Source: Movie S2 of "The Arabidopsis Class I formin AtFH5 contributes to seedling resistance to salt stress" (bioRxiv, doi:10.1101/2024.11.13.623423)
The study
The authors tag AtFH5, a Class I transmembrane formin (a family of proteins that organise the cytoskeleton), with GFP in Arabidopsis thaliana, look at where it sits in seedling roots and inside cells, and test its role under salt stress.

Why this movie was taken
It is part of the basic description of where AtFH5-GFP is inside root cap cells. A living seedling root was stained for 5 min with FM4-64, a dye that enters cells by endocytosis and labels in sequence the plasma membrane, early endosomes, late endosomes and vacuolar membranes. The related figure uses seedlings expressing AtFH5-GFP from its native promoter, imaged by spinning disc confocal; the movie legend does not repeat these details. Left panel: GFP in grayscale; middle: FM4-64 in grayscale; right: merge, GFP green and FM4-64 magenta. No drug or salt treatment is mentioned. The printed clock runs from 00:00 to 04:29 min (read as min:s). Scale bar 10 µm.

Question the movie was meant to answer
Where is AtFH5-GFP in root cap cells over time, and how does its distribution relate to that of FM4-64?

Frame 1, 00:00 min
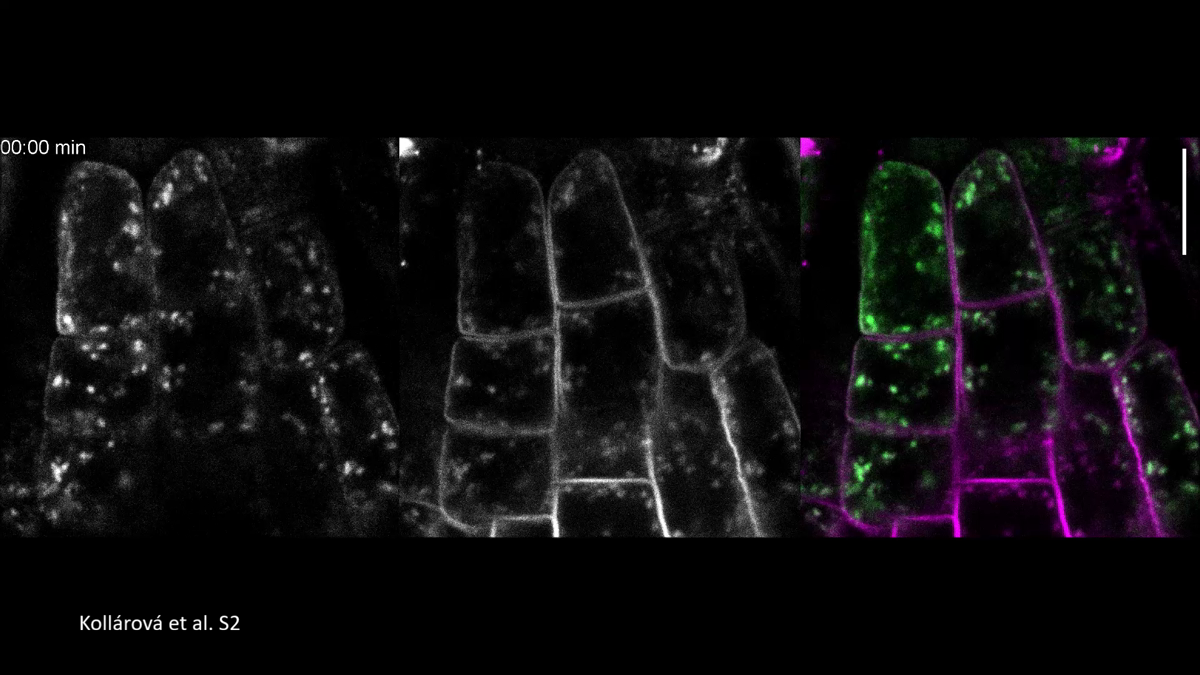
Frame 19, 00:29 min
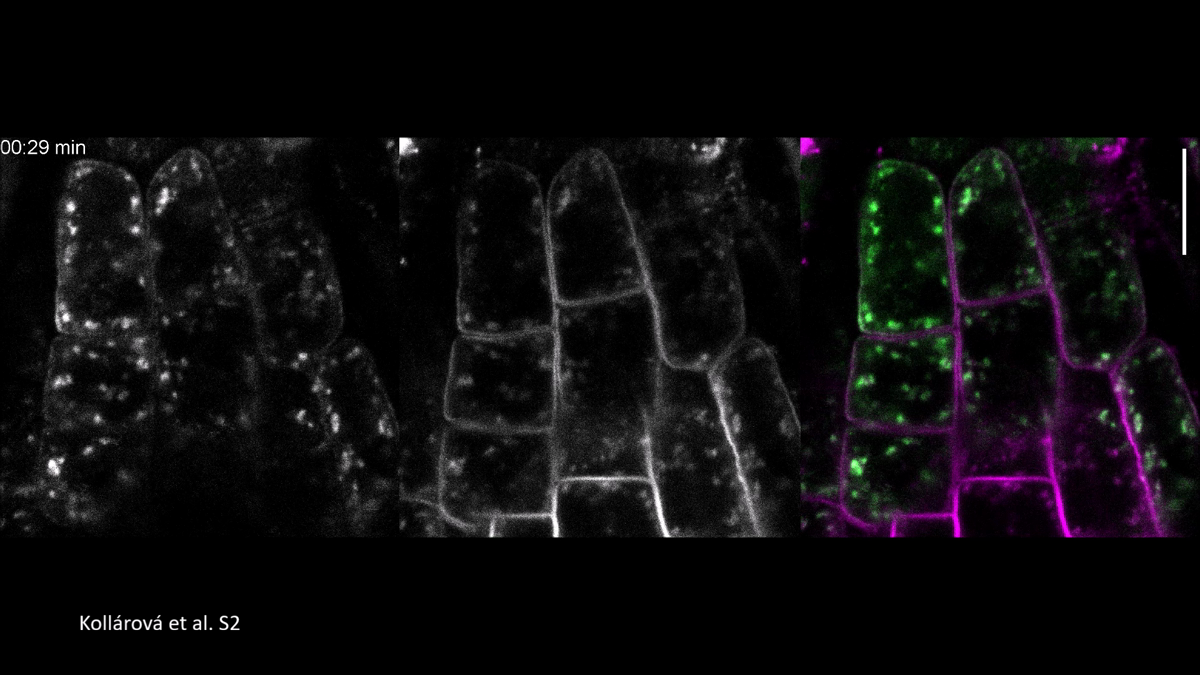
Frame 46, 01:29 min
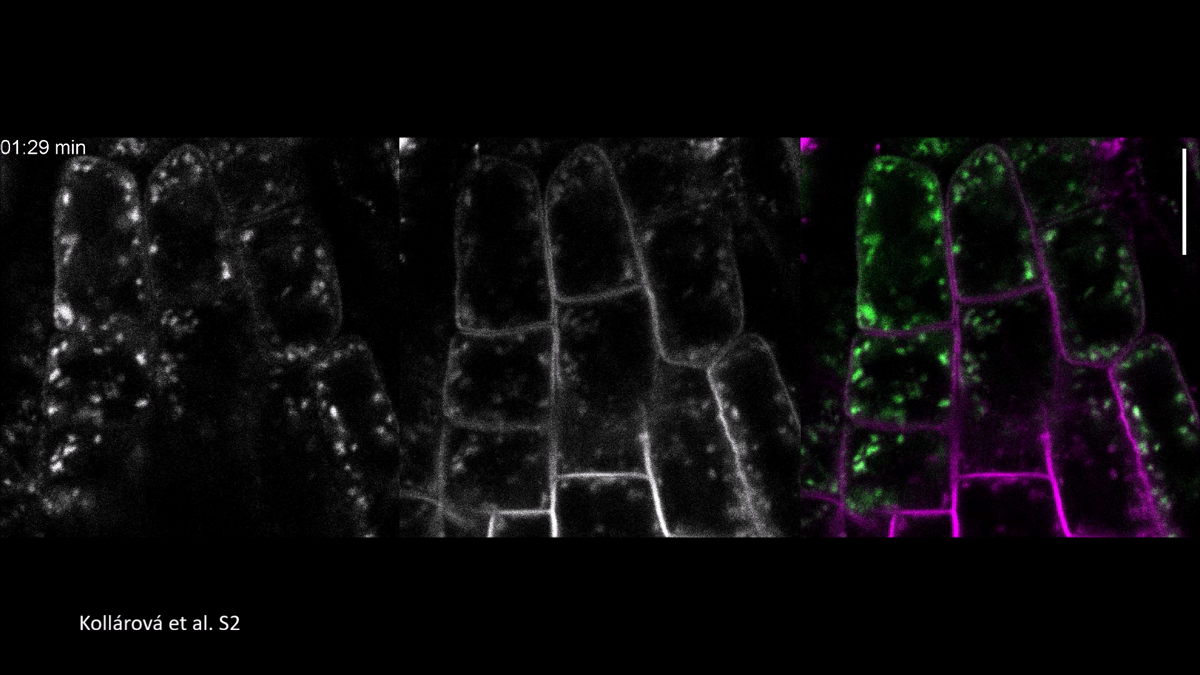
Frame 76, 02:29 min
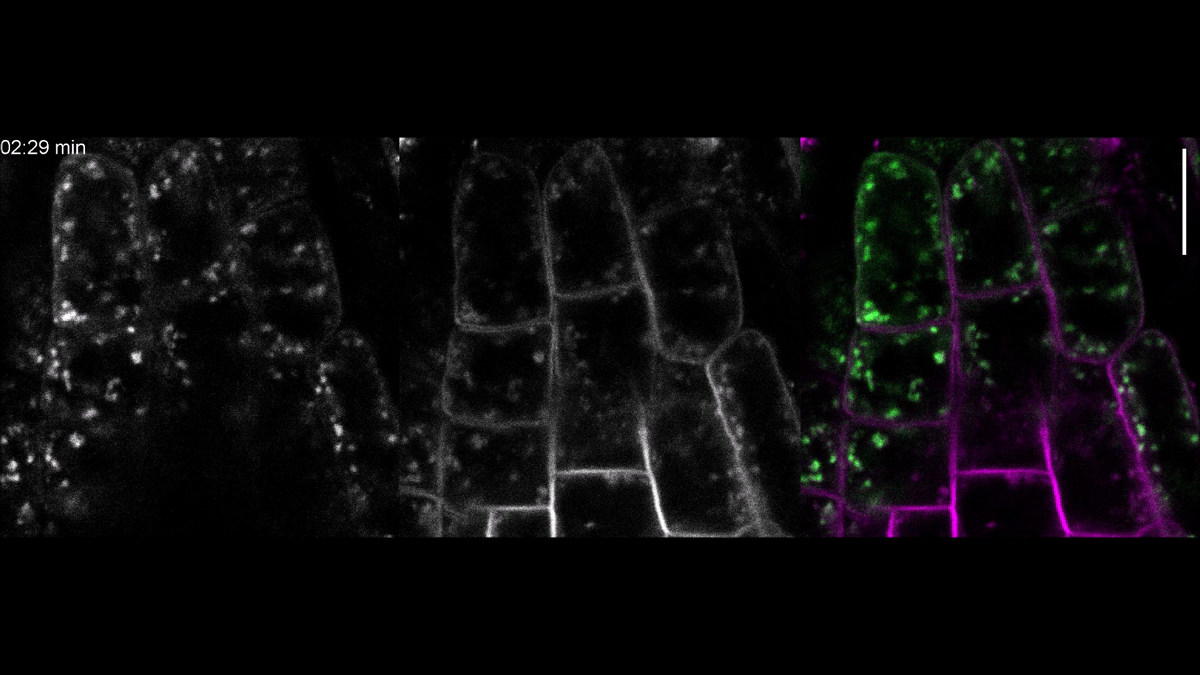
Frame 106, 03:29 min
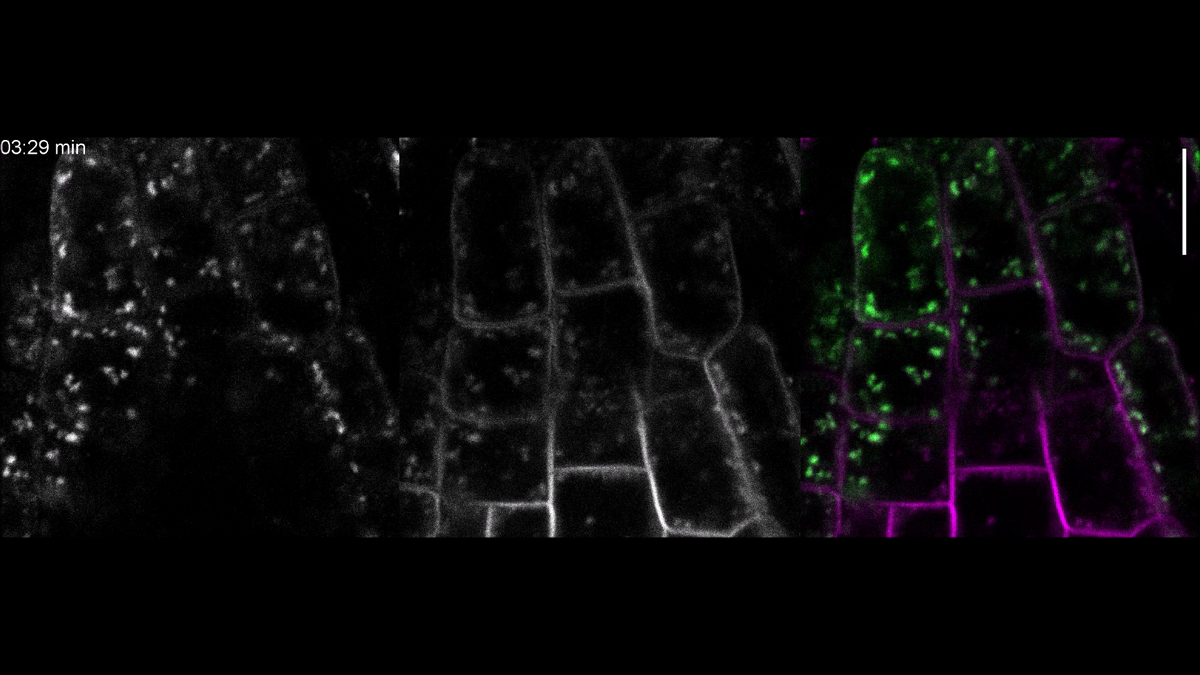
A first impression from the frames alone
An AtFH5 site at one cell corner stays occupied for the whole movie while its contents change. An AtFH5 group is present at this corner at all ten time points, while most other bodies change place within 30 s. It changes between a compact clump, a form with a darker centre (about 01:29) and several bodies spread along the cross-wall, so the site seems more stable than any one body. The corner is where two cap cells meet the outside and might later separate. Local actin capture, focused secretion or wall loosening there is a guess; a thick pocket of cytoplasm could also hold organelles.

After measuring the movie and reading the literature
One root-cap cell corner stays full of organelles
In one root-cap cell, one corner holds a bright cluster of formin-tagged compartments in all ten images over four and a half minutes, but the membrane dye is concentrated there too and most other corners measured do not match it, so it looks more like a local crowd of organelles than a special formin site.

No marker for cytoplasmic volume, Golgi or actin was imaged, so no cause can be tested here. What can be tested is whether one corner of the brightest outer root cap cell is unusual, and whether AtFH5 is unusual there.

The observation holds for one corner of one cell. The movie is ten images about 30 s apart, each repeated 15 times. In 10 of 10 the basal outer corner is the brightest place on that cell's inner contour, at 1.8-3.6 times the median GFP. The group changes from a dim-centred rim to two lobes to a row of bodies. Whether bodies are exchanged is not shown; the main peak stays nearly in place, and the corner's pattern is more stable than 10 of 13 other sites.

It does not extend to corners as a class. Of eight corners scored in three cells, two are in the top 20% in every image: this one and an inner corner of the cell below, which does not face the outside. Of three outer basal corners in the movie, one is strong. In Z-stack S1, none of three cells reaches this strength, although outer basal corners are in the top 20% in 5 of 8 cell-slices against 2 of 8 for inner ones. That small bias goes against my reading, but the slices are not independent.

Nor is there an AtFH5 excess. FM4-64, a general marker of endocytic membrane, exceeds its own median more strongly than GFP in 10 of 10 images. Bleed from GFP does not account for this: after subtracting a generous share, the corner remains the richest place in FM4-64. GFP per FM4-64 is middling, below three sites of the same cell and above two. Plasma membrane nearby may add some dye signal.

My reading is that membrane-rich cytoplasm gathers at this corner beside a large vacuole, and AtFH5 bodies are among its contents. That is inferred. Geometry alone is not enough, because three of eight corners, including another in the same cell, average below their median. A single long-lived cluster resting there is the main rival. Actin capture, secretion and wall loosening are untested and unsupported.

The text passages and figures I opened do not report a corner site. The nearest known case, RAB-A5c edge vesicles, lacks FM4-64, unlike this cluster. What remains new is one cluster in one cell; scoring edges in 3D over many cells with a volume marker and an unrelated TGN marker would decide. I score it low.

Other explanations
1. Corner-specific AtFH5 site (actin capture, focused secretion or wall loosening): about 7%; each mechanism untested. For: A's corner is its brightest position in 10/10 images; S1 outer basal corners reach the top 20% more often (5/8 cell-slices) than inner ones (2/8). Against: in S2 strong outer basal corners are 1 of 3 (cell below 3/10 times in the top 20%; right-hand cell dim, disc means 9-23 against 75-125 in A); an inner corner does as well as A's; no AtFH5 excess over membrane dye.
2. One long-lived, multi-lobed body or cluster resting there, with shape changes from rotation or focus drift: about 20%. For: main peak keeps its place, corner match above 10 of 13 sites. Against: late images show several separate bodies. Overlaps with the main explanation.
3. Artefact: about 3%. Fifteen-fold repetition makes 10 images look like 150, but saturated pixels are under 0.06% and the signal survives registration.

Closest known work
Nearest: PMC4766369 (opened in passages): RAB-A5c compartments cluster at geometric cell edges in young Arabidopsis organs, shown in 3D. Same: membrane bodies at a cell edge. Differs: those brighter edge bodies stay unlabelled by FM4-64 even after 60 min; the corner here is rich in FM4-64, in a mature cap cell, with another protein. What is left as new: one FM4-64-positive, AtFH5-positive cluster at one corner of one cell.
PMC7318577 (opened in passages): review; says it is uncertain whether edges organise actin.
PMC12416715 (opened in passages): BRK1, an actin regulator, enriched at cell edges; not endosomal bodies.
PMC9245187 (opened in passages): outermost cap cells become vacuolated before detachment; fits a large-vacuole reading; no formin.
PMC6258422 (search abstract only): AtFH3/AtFH5 in pollen tube actin assembly; other cell type.

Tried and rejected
Persistence as evidence for a corner domain: rejected, because all three cells traced have positions at 10/10 and one is an inner corner. Faster body turnover at the corner: not found; it is more stable than most sites. GFP bleed as the source of corner FM4-64: rejected by subtraction. Simple geometry as the whole answer: weakened by 3 of 8 corners below median. S1 as a repeat: weak outer basal bias only. S4 mock: bodies at many peripheral positions, viewed, not scored. Outlines were hand-traced at four times and interpolated, which matters most for dim cells.

